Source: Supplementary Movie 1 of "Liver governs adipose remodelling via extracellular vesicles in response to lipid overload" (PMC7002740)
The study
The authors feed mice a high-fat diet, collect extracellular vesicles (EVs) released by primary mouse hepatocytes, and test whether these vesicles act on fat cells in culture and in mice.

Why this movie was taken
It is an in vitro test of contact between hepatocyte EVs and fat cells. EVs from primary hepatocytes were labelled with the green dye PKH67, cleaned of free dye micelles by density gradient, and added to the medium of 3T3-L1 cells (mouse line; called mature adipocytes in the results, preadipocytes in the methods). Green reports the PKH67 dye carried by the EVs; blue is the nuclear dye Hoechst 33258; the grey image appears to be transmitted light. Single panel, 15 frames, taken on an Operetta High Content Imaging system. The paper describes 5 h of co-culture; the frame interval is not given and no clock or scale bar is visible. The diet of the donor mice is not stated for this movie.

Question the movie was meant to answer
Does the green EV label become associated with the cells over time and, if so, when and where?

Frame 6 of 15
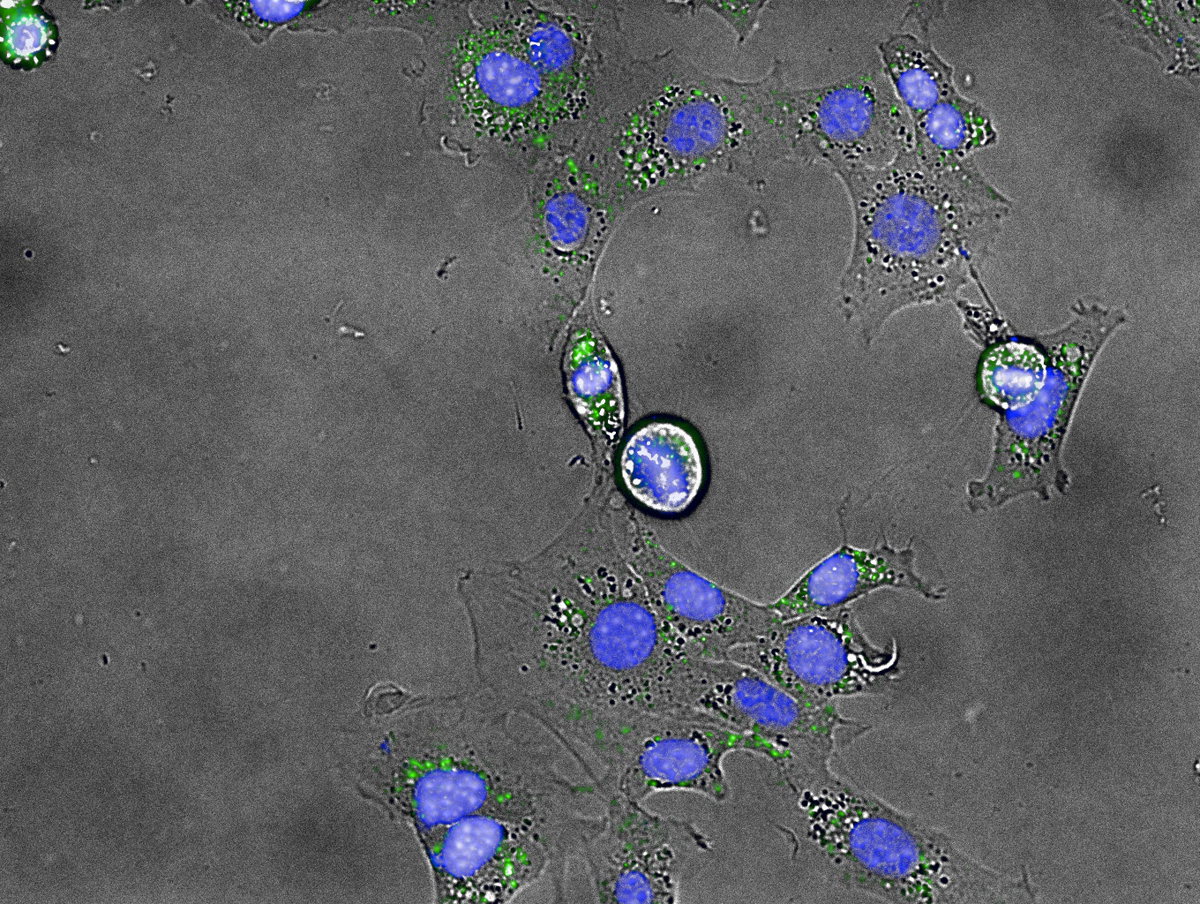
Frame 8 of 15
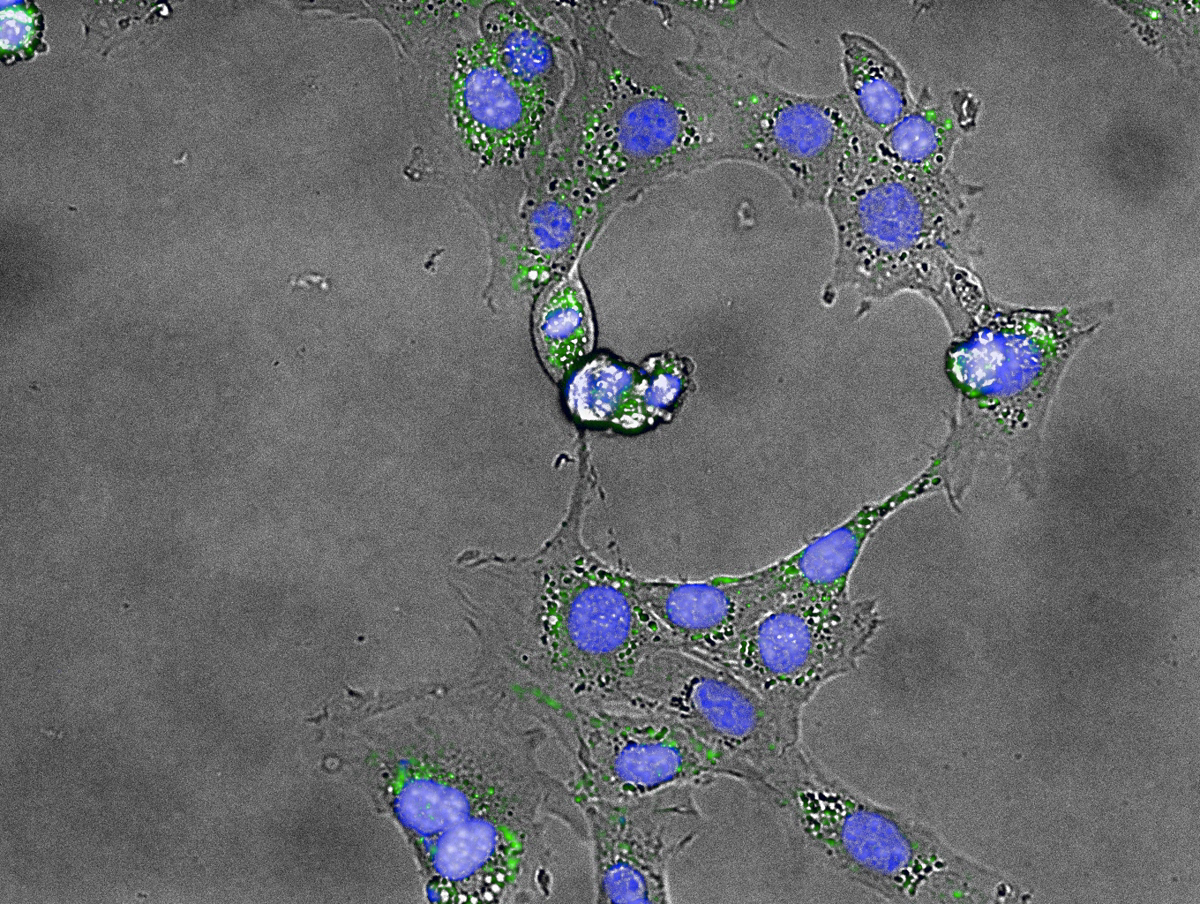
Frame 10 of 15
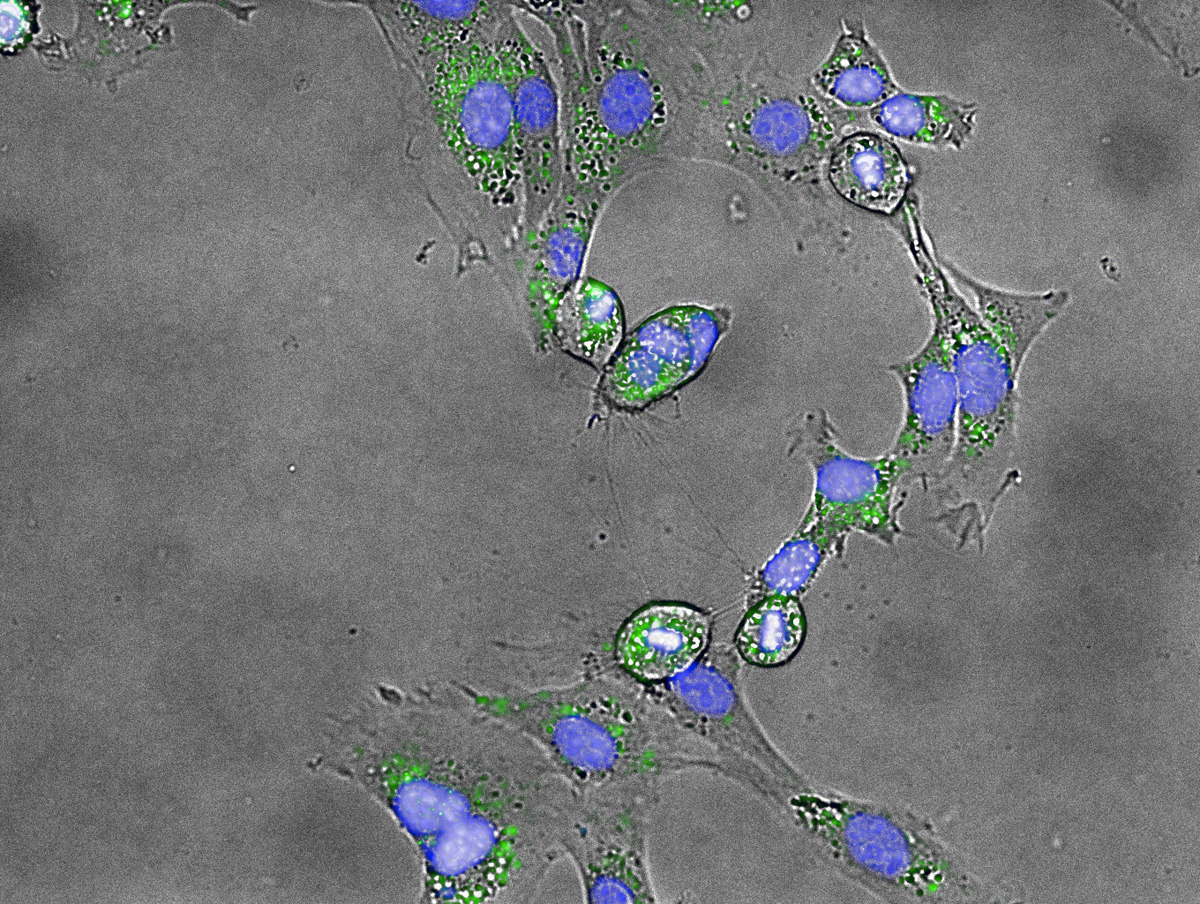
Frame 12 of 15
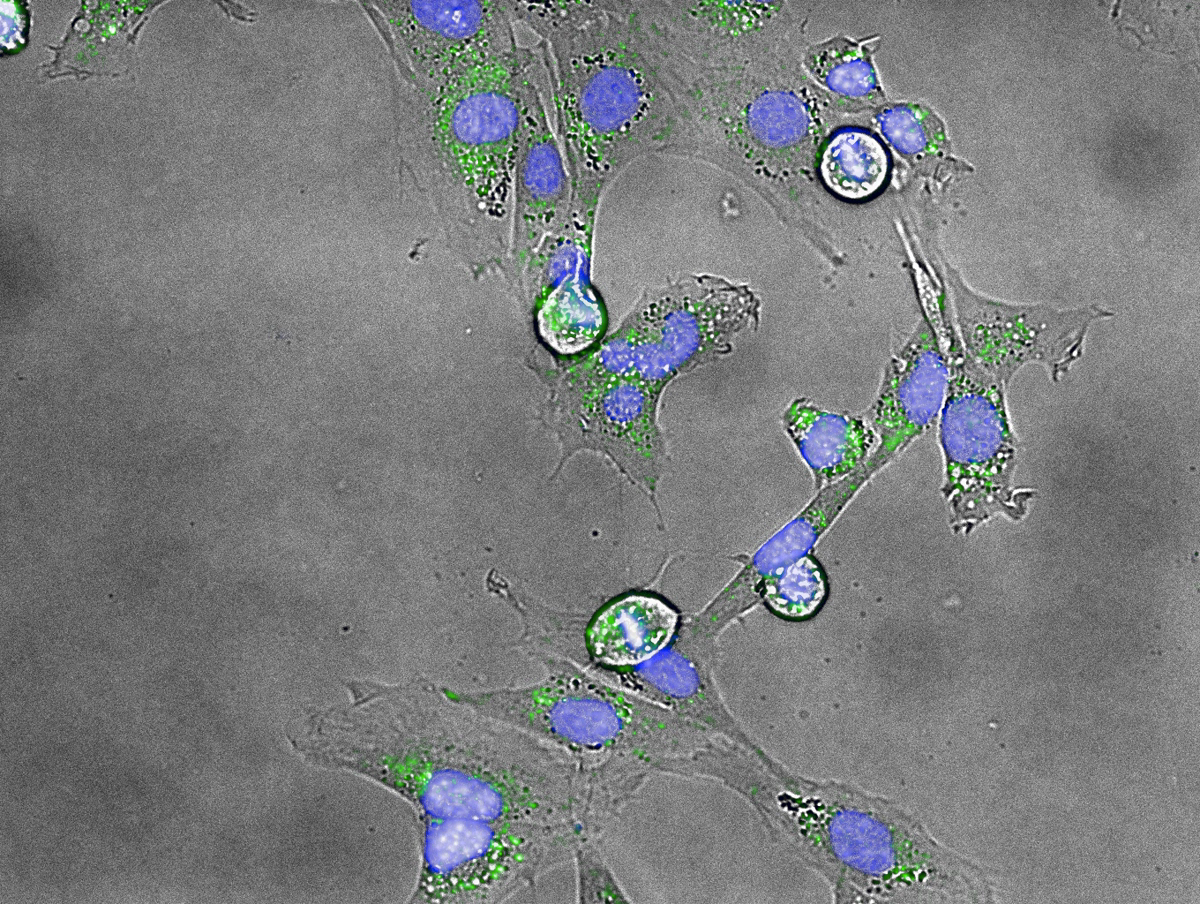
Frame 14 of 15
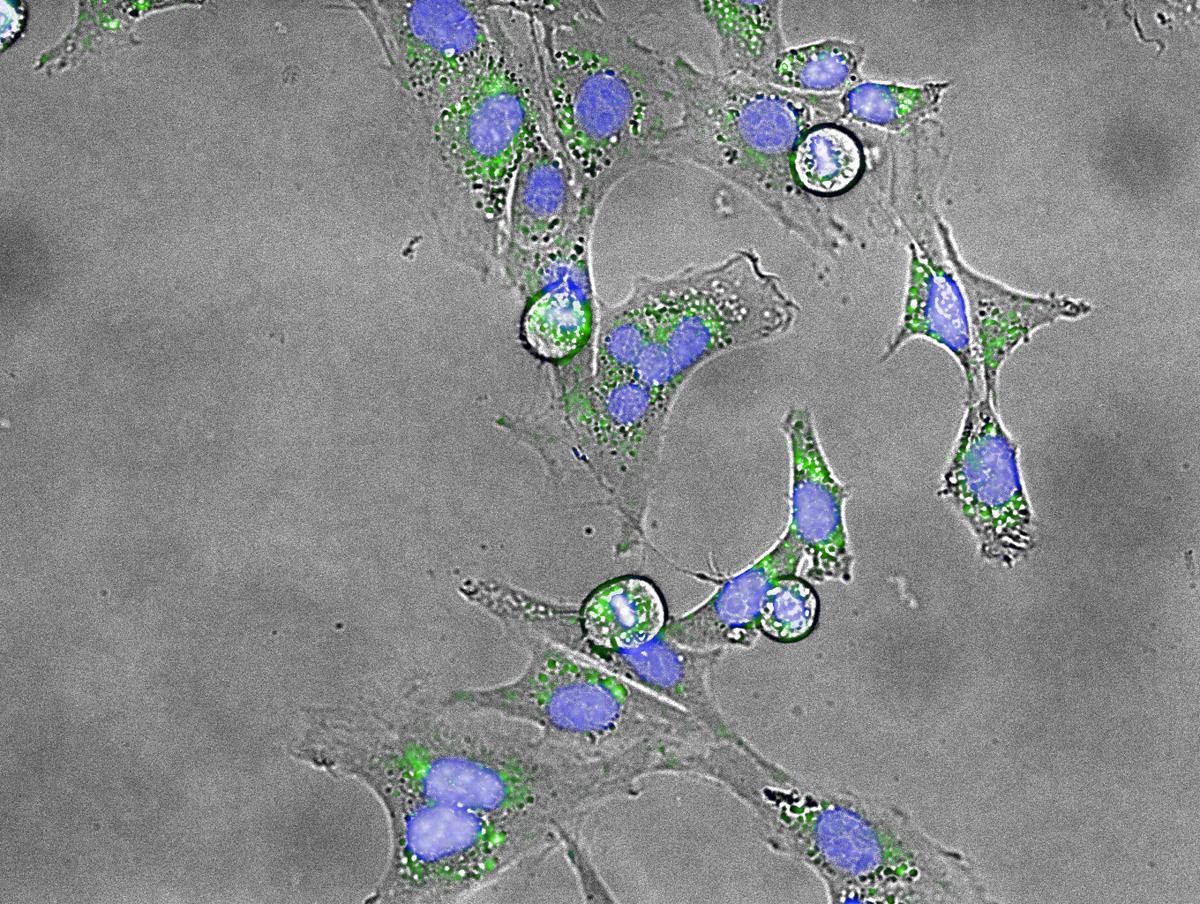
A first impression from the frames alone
Mitotic entry looks ordinary, but exit stalls: four cells round and condense, and none visibly reaches anaphase. Seen: the two lower cells keep bar- or patch-like chromatin for frames 9-15 and the upper right cell for frames 10-15. The slender cell shows condensed chromatin from about frame 6 and is still a sphere in frame 15, though a neighbouring nucleus overlaps it later. Established: metaphase normally lasts well under an hour in most cultured mammalian cells, and a persistent plate implies an unsatisfied spindle checkpoint. Inference: if 15 frames span 5 h, the holds last roughly 1.8 to over 3 h. About six entries among some twenty cells in 5 h could be ordinary for a proliferating line, so the anomaly is failure to leave mitosis rather than a wave of entry. Hoechst plus repeated illumination, EV or dye load, or existing ploidy defects could cause it.

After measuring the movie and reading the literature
Dividing cells stall or fail to separate
In one movie made to show liver vesicles entering fat-cell precursors, six cells start to divide: four are still rounded and undivided when recording ends (three with clearly condensed chromosomes), and the other two re-flatten without visibly making two daughter cells, for reasons the movie cannot tell.

The tests that would identify a cause cannot be run: this is the only movie, with no EV-free, dye-only, Hoechst-free or low-light control, and recording stops while cells are still rounded. What follows is a description of six cells in one field.

Four of six cells that begin mitosis are still round and undivided in the last frame. In three of them the condensed chromatin is clear. The lower-left cell is in interphase in frame 8 and shows a textbook metaphase bar in frames 10-14. The lower-right cell has a plate in frames 9-11, a round or patchy mass in frames 12-14 and a bar again in frame 15. The upper-right cell holds a ragged plate in frames 10-15. The slender cell rounds from about frame 6, but glare and an overlapping nucleus make its chromatin uncertain.

Two of six do exit, which limits the claim. The central cell, with a double nuclear profile beforehand, separates its chromatin at frame 8 and then spreads as one cell with four nuclear bodies: separation occurred, cell division did not finish. The right cell shows a plate at frame 6 and is flat by frame 9. Two nuclei are present in that pair before and after, and neither is halved in area (2,465 and 2,639 px, then 2,425 and 3,344 px), which favours exit without division. No entry visibly gives two separate daughters.

The duration rests on an inference. The sister myocyte series has fifteen panels whose hour labels imply 20 min per frame. On that clock the holds are at least 1.7-3 h, longer than normal mitosis, but censored.

The commonest explanation would be imaging stress from live Hoechst and short-wavelength light. Light is known to prolong mitosis and arrest cells (PMC12738901; PMC10620154). Against this, published delays are shorter, a far-red Hoechst probe did not change mitotic duration (PMC5962532), the slender early entrant does not fit a cumulative-dose order, and the light dose is unknown. Pre-existing ploidy defects or handling stress could contribute. An EV or PKH67 effect is unsupported: one arrested cell carries less label than several flat cells.

The paper does not report mitosis here. Its text, Fig. 5a, Fig. 6g, Supplementary Fig. 6a and the reviewers' file concern uptake. What remains new is only that this uptake movie contains stalled and failed mitoses. It is a useful caution: the filmed cells are cycling, and their health during imaging is not established.

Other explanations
1. Pre-existing ploidy or line defect, about 25%. For: the central cell has a double nuclear profile before division and the upper-right nucleus is large. Against: the lower-right and slender nuclei look ordinary in size.
2. Temperature, handling or on-stage conditions, about 15%. For: several cells are rounded or blebbing in frame 1 and spread later. Against: cells spread and move afterwards. No control.
3. EV cargo or PKH67 load, about 6%. For: arrested cells carry label, with high coverage in the lower-left and slender discs (0.46 and 0.44 in frame 11). Against: the arrested upper-right cell has 0.12, while flat interphase discs span about 0.01-0.30; rounding and glare bias this measure. The paper's EdU result compares two EV types and does not test EV against none.
4. Frame interval much shorter than 20 min, about 2%: contradicted by the sister layout and the stated 5 h, but no clock is on this movie.
5. Rounded dying cells rather than mitosis, about 2% overall: unlikely for cells with a clear bar; possible for the slender cell.

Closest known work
Nearest: PMC12738901 (PhotoFiTT, opened). Same: light exposure prolongs mitotic rounding and increases arrested cells. Differs: CHO, controlled light dose, no Hoechst or EVs tested in the passages read.
PMC10620154 (opened). Same: fluorescence imaging prolongs mitosis, more in later entrants. Differs: RPE1, shorter delays, no severe abnormalities.
PMC11468280 (opened). Hoechst 33342 inhibits proliferation in its abstract at 57 nM; its results text calls the effect at that dose slight and not significant; differs in dye and readout.
PMC5962532 (opened). SiR-Hoechst blocks mitotic entry but does not alter mitotic duration; this counts against dye alone.
PMC3149067 (search abstract only). Extended metaphase arrest causes chromatid scattering.
What is left as new: only the occurrence of such stalled or failed mitoses in this EV-uptake movie. No paper linking hepatocyte EVs or PKH67 to mitotic arrest was returned.

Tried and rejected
- Automatic chromatin-shape fitting: neighbouring nuclei and glare enter the mask; visual review used.
- Anaphase in the lower-left cell at frame 15: the second piece is the neighbouring nucleus.
- Bleaching curve: confounded by rising background.
- Green load against arrest: no consistent relation, and biased by rounding.
- Matching Fig. 5a to this field to fix the clock: no match found; clock inferred from Supplementary Fig. 6a.
- A universal failure to separate chromatin: rejected, the central cell separates chromatin at frame 8.

